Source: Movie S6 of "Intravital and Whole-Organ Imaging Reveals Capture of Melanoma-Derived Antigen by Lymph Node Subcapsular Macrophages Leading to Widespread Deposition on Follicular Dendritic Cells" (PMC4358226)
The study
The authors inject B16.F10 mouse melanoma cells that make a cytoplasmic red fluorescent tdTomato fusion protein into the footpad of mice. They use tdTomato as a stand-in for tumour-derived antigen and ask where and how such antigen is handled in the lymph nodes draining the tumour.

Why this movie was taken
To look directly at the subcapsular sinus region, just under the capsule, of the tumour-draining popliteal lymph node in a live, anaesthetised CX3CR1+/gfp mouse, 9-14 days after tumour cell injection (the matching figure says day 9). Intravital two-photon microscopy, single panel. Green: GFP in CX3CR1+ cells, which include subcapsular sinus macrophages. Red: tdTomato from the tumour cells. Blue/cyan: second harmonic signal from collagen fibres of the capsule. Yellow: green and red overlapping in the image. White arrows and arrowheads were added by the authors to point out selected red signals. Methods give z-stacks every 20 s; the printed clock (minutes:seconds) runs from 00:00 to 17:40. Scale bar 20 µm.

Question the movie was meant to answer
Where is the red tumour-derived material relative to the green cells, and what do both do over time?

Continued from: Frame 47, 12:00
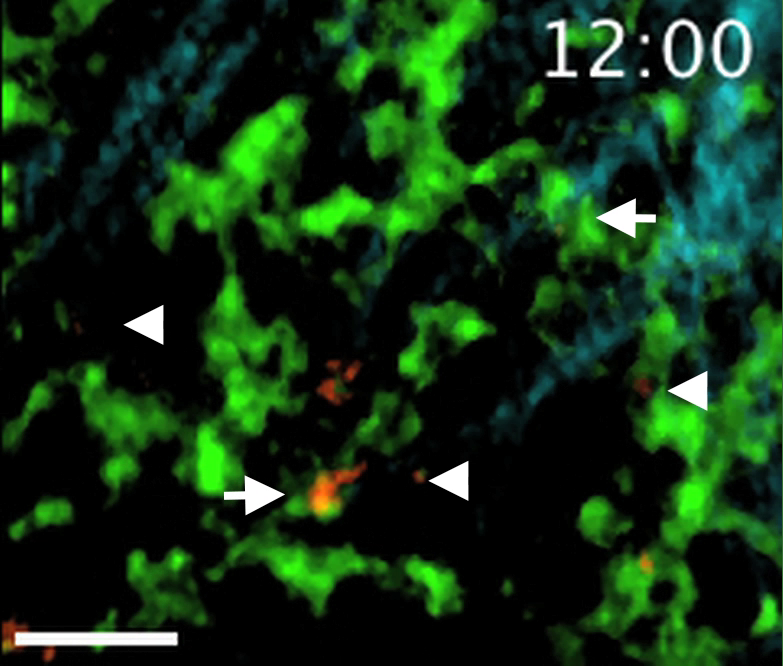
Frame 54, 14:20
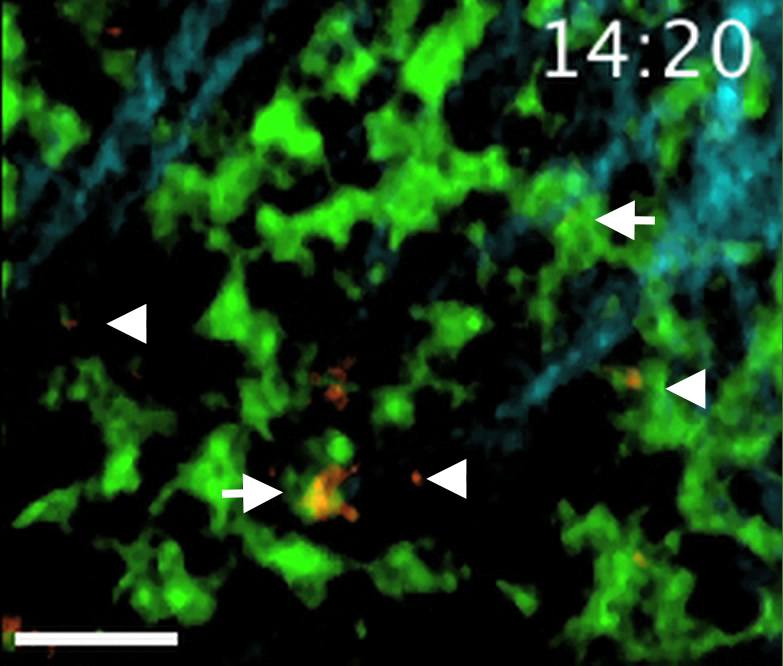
The host macrophage keeps the large tumour cluster without visible help from its neighbours. The GFP-positive structure toward the capsule is largely gone by 13:20, yet the cluster stays on a compact host body until a small GFP-positive body reappears above it at 14:20. This weakens my idea that two cells must share the cargo. Overlap persists at the core while lobes toward and away from the capsule project beyond GFP, which suggests partly enclosed, soft debris. Cytosolic GFP would be excluded from a phagosome's interior, so overlap alone cannot show that the core is internalised.

At lower right, the ring closes into a branched mass, but the inclusion stays within about 1 µm and on GFP, so cargo holding outlasts reshaping of its host. The branched column to the left of the cluster extends a thin process away from it by 13:40, so the remodelling is not simply aimed at tumour material. The ragged material remains mostly outside GFP, the right-hand speck stays at its column's edge, and the isolated speck has not drifted.

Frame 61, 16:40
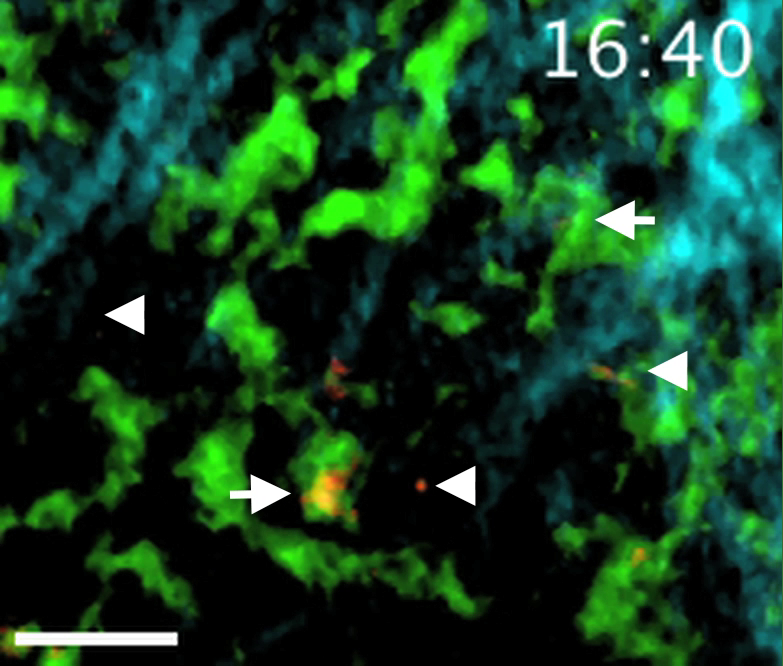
The host macrophage changes shape around the large tumour cluster without clearly closing over it. The GFP-positive body above it joins it by 14:40, and from 15:20 a single rounded cell about 12 µm long persists, with the cluster in its half away from the capsule. I was probably wrong to treat that upper body as a neighbour; it looks like part of the host. GFP borders only a little over half of the cluster's outline from 15:40 to 16:20 and about three quarters at 16:40, less than at 08:00, and lobes still project, so this is not steady wrapping. The cluster briefly looks smaller at 15:00 and is back to its usual size by 15:20, so its apparent compactness varies with the view.

The column to the left sends a process toward the ragged material from 15:20 and keeps contact through 16:20. By 16:40 a thin strand runs on past it to the host, so this probing again brings no visible uptake.

The right-hand speck becomes a 5 µm streak at 16:40, mostly beyond GFP, arguing against stable internalisation. The lower right inclusion and isolated speck stay put. Collagen spreads into view, so a plane shifting toward the capsule may explain some network thinning and the loss of left-hand material.

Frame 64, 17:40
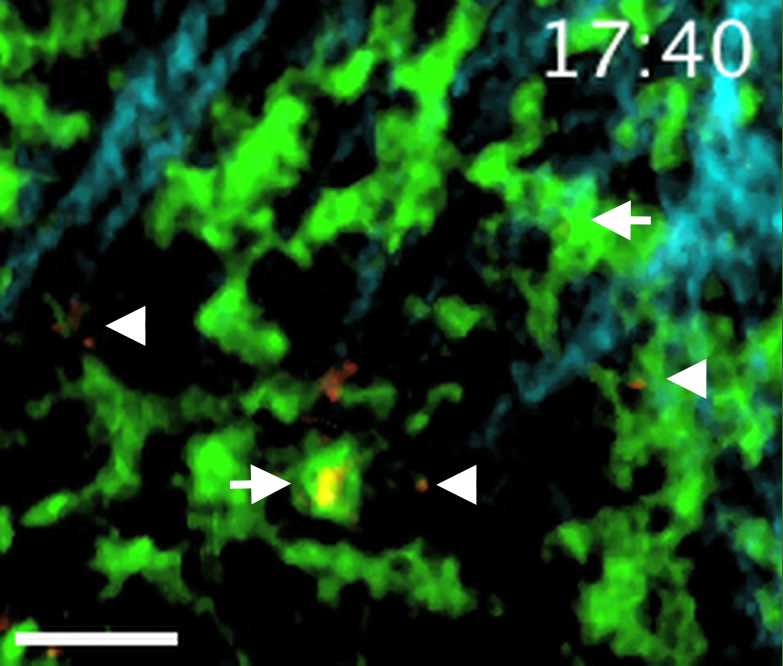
The host macrophage now has GFP around nearly the whole outline of the large tumour cluster at 17:00 and 17:40, though small lobes still reach the margin at 17:20. Coverage rises from about half at 16:20 within 40 s, before GFP brightens across the field. This is compatible with wrapping or engulfment, but a similar view at 08:00 was lost again, and one view cannot exclude material lying on top. The cluster looks like a bar about 6 µm long at 17:40, but its visible area falls by about 40% in the last 20 s, too abruptly to read as steady compaction.

GFP strengthens across the network while collagen recedes, so the plane has probably shifted back from the capsule. The left-hand tumour material returns as dim pieces just beyond its branched cell, so its earlier loss was not clearance. The capsule-side inclusion overlaps GFP again at 17:20, then fades; the lower right one is lost only at 17:40.

The right-hand speck regains GFP contact, and processes flank the ragged material without enclosing it. The isolated speck stays put, with faint GFP on it at 17:00 and 17:40, as at 03:20, so a very thin process may reach it. Over nearly 18 minutes, CX3CR1-GFP cells probe quickly, while tumour material is mostly retained locally, one piece drawn into the lower right network and others left outside, with no clear handover.

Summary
Lymph entering the subcapsular sinus brings tumour-derived material past CX3CR1-GFP cells, many of them probably resident macrophages, which can capture and hold it. Over 17:40, these cells largely kept their places while their processes changed within 20-40 s. tdTomato material was present from the start and mostly stayed local. The clearest capture was at the lower right: a piece about 2 µm across hung outside the network's edge from about 02:40, overlapped GFP from 06:20 and lay about 5 µm further in by 08:40, staying on GFP until 17:20. The large cluster remained with one host throughout. GFP bordered nearly all of its outline at 08:00, about half at 13:00 and 16:20, and nearly all again at 17:00 and 17:40, so its enclosure looked reversible rather than progressive.

Touching did not guarantee uptake: the left branched cell touched tumour material by 01:40 but had left it behind by 05:00. At the right-hand network, contact with a speck was repeatedly lost and regained, and its uptake stayed unresolved. Several pieces remained outside GFP, and one isolated speck hardly moved. The apparent network collapse at 11:40 reversed by 12:00, so it was a focal or signal change, and brief gaps elsewhere deserve caution. Tumour signal also faded across the field, so dimming alone is not clearance.

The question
The movie answers the question partly. It clearly shows tumour-derived material both overlapping CX3CR1-GFP cells and outside them. The large cluster overlaps its host at 00:00, 05:00, 08:40 and 17:40, while the left-hand material and isolated speck lie mostly outside GFP. It also shows that GFP-positive cells remodel quickly while most tumour material stays local, with one piece drawn inward and no clear handover.

It does not prove internalisation. A single view cannot separate cargo inside a cell from cargo on or above it. In other work, subcapsular sinus macrophages retain particles but have low phagocytic activity (PMC6413714), so surface holding remains a serious alternative. CX3CR1-GFP alone does not identify every host as a macrophage, and B cells are unlabelled, so transfer to them is untested.

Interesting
First, the lower right network seems to retrieve a piece from its edge at roughly 0.9 µm per minute, as thin arms close around it. I am fairly confident it moved and gained GFP overlap, since overall GFP did not rise, but less sure it was engulfed. Full image stacks with a membrane label and a pH-sensitive tumour protein could show closure and acidification, there and at the large cluster.

Second, the isolated speck stays within about 2 µm for nearly 18 minutes, with only faint GFP on it at 03:20, 17:00 and 17:40. Matrix, lymphatic endothelium, a GFP-negative phagocyte or a very thin GFP-positive process may hold it. I am confident it is retained, but not by what. Labels for CD169, LYVE-1 and matrix would help, with beads in the lymph to measure flow.

Third, the processes change faster than expected: earlier live imaging found the long processes of subcapsular sinus macrophages relatively static, unlike those of dendritic cells (PMC3365896). Some cells here may be dendritic cells or monocytes, the tumour may alter the macrophages, or focal shifts may exaggerate the motion. Focal shifts can also mimic contact, so my confidence is low. CD169 and CD11c labels with 3D tracking in tumour-draining and control nodes would separate these.

